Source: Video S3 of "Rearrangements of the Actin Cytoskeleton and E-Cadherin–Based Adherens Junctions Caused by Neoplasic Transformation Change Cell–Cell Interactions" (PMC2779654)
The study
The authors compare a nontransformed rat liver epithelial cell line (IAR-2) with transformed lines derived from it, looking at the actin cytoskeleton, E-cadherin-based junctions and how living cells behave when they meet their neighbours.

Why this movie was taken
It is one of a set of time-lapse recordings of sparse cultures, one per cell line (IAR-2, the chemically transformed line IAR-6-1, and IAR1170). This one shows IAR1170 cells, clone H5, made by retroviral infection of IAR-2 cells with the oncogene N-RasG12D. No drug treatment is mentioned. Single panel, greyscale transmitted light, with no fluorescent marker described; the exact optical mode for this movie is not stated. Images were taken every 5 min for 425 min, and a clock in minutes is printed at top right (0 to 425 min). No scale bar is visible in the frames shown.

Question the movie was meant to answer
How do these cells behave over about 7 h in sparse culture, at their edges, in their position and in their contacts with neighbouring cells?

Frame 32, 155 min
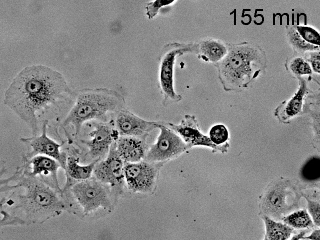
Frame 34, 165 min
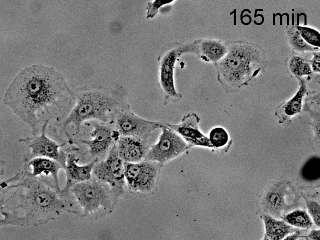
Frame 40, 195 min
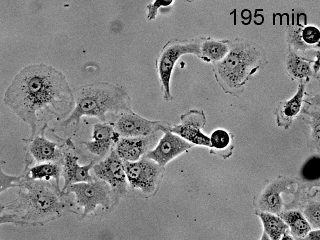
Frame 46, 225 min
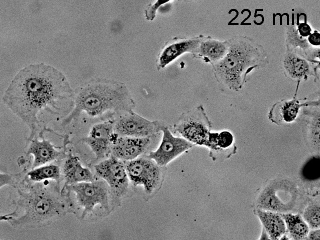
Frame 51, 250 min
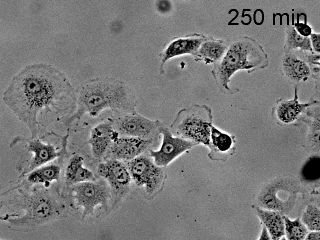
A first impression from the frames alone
A cleavage furrow appears to regress, and the cell respreads with two nuclei in one outline. Seen: a sphere with a chromosome bar pinches into two lobes at about 210-215 min. The notch is gone by about 255 min. One dense body respreads, and from 340 min two adjacent nuclear profiles lie in one outline and stay there to 425 min. Known: a furrow can regress before abscission and leave a binucleate cell. Inference: failed cytokinesis is the simplest reading. Two alternatives remain: one daughter sliding under its sister, or a cell-in-cell (entosis-like) event in which the outer lobe covers the inner one. Such a failure would be a route to tetraploidy, but one case cannot be tied to Ras.

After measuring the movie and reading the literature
Dividing Ras-transformed cell probably ends with two nuclei
One Ras-transformed rat liver cell starts with one nucleus, rounds up and begins to pinch in two, and later shows two touching nuclei in what looks like one outline, probably a failed division, although a thin boundary between two pressed-together daughters could not be excluded.

Two tests that would settle this, a membrane marker with z-sections and a DNA marker, cannot be run on a transmitted-light movie. The boundary test that could be run was inconclusive: brightness in the plane between the two nuclei, beside them, is weakly raised in 7 of 8 frames and overlaps that of a flat pair known to be two cells. The claim is therefore about one cell and is only probable.

The cell enters mitosis with one nucleus. At 150-155 min it draws in, showing one nuclear outline, then becomes a dark sphere against an elongated neighbour. It lengthens at 205 min and is notched from below at 210 min, as at the start of furrowing; this stage is inferred from shape.

The division then departs from the controls. Its projected neck never becomes narrower than 0.57 of the smaller lobe and widens again, while 2 of 2 divisions that separate, one in this movie and one in Video S2, fall to 0.10 and zero. Lobes lying over each other could hide a cleft.

The first reader's timing needs correction. A pale cleft is visible until about 250 min, and at 280-300 min a triangular and a round body are again separated by a pale line. One outline appears only at about 310-325 min. From 335 min two nuclei lie in contact behind one lamella, about 10-12.6 px apart from 355 to 425 min, with no sign of parting.

Failed cytokinesis remains the best explanation, at about 65%. Complete division with daughters pressed together or overlapping is next, at about 27%. Cell-in-cell is unlikely: no inner outline or vacuole is seen. Two nuclei before mitosis does not fit the frames before rounding.

There is no rate. Of five mitosis-like events noticed in this movie, two have a readable outcome, and one of those two is this cell. The event repeats in 0 of 2 other movies; the IAR-2 movie shows no division in the frames sampled, so there is no parental comparison.

The paper does not discuss it; Figure 2C prints the two-nucleus outline at 425 min without remark. The biology is known: BRAF V600E causes furrow regression in live cells, and mutant-NRAS melanocytes are binucleate; v-Src acts likewise. In H-RasV12 fibroblasts simple binucleation was as frequent in controls, so this cell says nothing about Ras. It is a probable, ordinary failed division.

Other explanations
1. Cytokinesis completed, daughters tightly apposed or overlapping: about 27%. For: pale line between two bodies at 280-300 min; boundary of flat neighbours becomes undetectable; the plane test overlaps that control; large lamellar overlap is measured in the paper, though for IAR-6-1. Against: nuclei touch across the supposed boundary, one lamella is visible, no separation in 90 min.
2. Near-complete division, then late re-merging of daughters at about 310-325 min: counted within the leading explanation as its late form; 5-min transmitted light cannot separate late furrow regression from fusion.
3. Cell-in-cell (entosis): about 5%. For: a round dark body within a spread sheet at 285-300 min. Against: two similar nuclei at the end, no vacuole halo or inner-cell outline seen.
4. Misidentification with the neighbour: about 2%; the granular neighbour stays separate, with a bright boundary from about 235 min.
5. Binucleate before mitosis: about 1%; one nucleus at 150-155 min.

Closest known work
Nearest: PMC9287415 (passages opened). BRAF V600E gives binucleate tetraploid cells by formation then regression of the furrow in live RPE-1 cells, linked to low RhoA; melanocytes of mutant-NRAS zebrafish are also binucleate. Same: furrow regression, RAS/MAPK link. Differs: live part is BRAF, NRAS only in fixed melanocytes. Left as new: one unmarked, unconfirmed instance in N-RasG12D rat liver epithelium.
PMC4562906 (passages opened): H-RasV12 fibroblasts; binucleation by cytokinesis failure after a normal-length mitosis was as frequent in controls, so not specific to Ras.
PMC5412395 (passages opened): v-Src causes furrow regression and binucleation, by time-lapse.
PMC5125678 and PMC11090133 (abstracts only): hepatocyte binucleation by cytokinesis failure or late regression; no Ras in the abstracts.
PMC4514802 (searched inside): same IAR lines including H5; the passage returned mentions only junctions dissolving during mitosis.

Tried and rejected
- Solidity of the dark body: the mask sometimes joins the neighbour (f37-39); replaced by the neck measure with two controls.
- First nuclear peak search: picked up edge halos; replaced by windowed tracking.
- Absence of a bright line as proof of no membrane: rejected, since flat two-cell controls lose it and the plane test overlaps them.
- Earlier statement that no bright line stands out in the plane between the nuclei: withdrawn; 7 of 8 frames are weakly positive.
- First sphere (0-150 min) as a second failure: blebs at 45 min, two lobes at 100-130 min, one elongated outline by 165 min, but later nuclei could not be counted. Undecided.
- First zoom was cropped too low.
- Automatic census of round bodies misses some mitoses and includes debris; used only as a check.

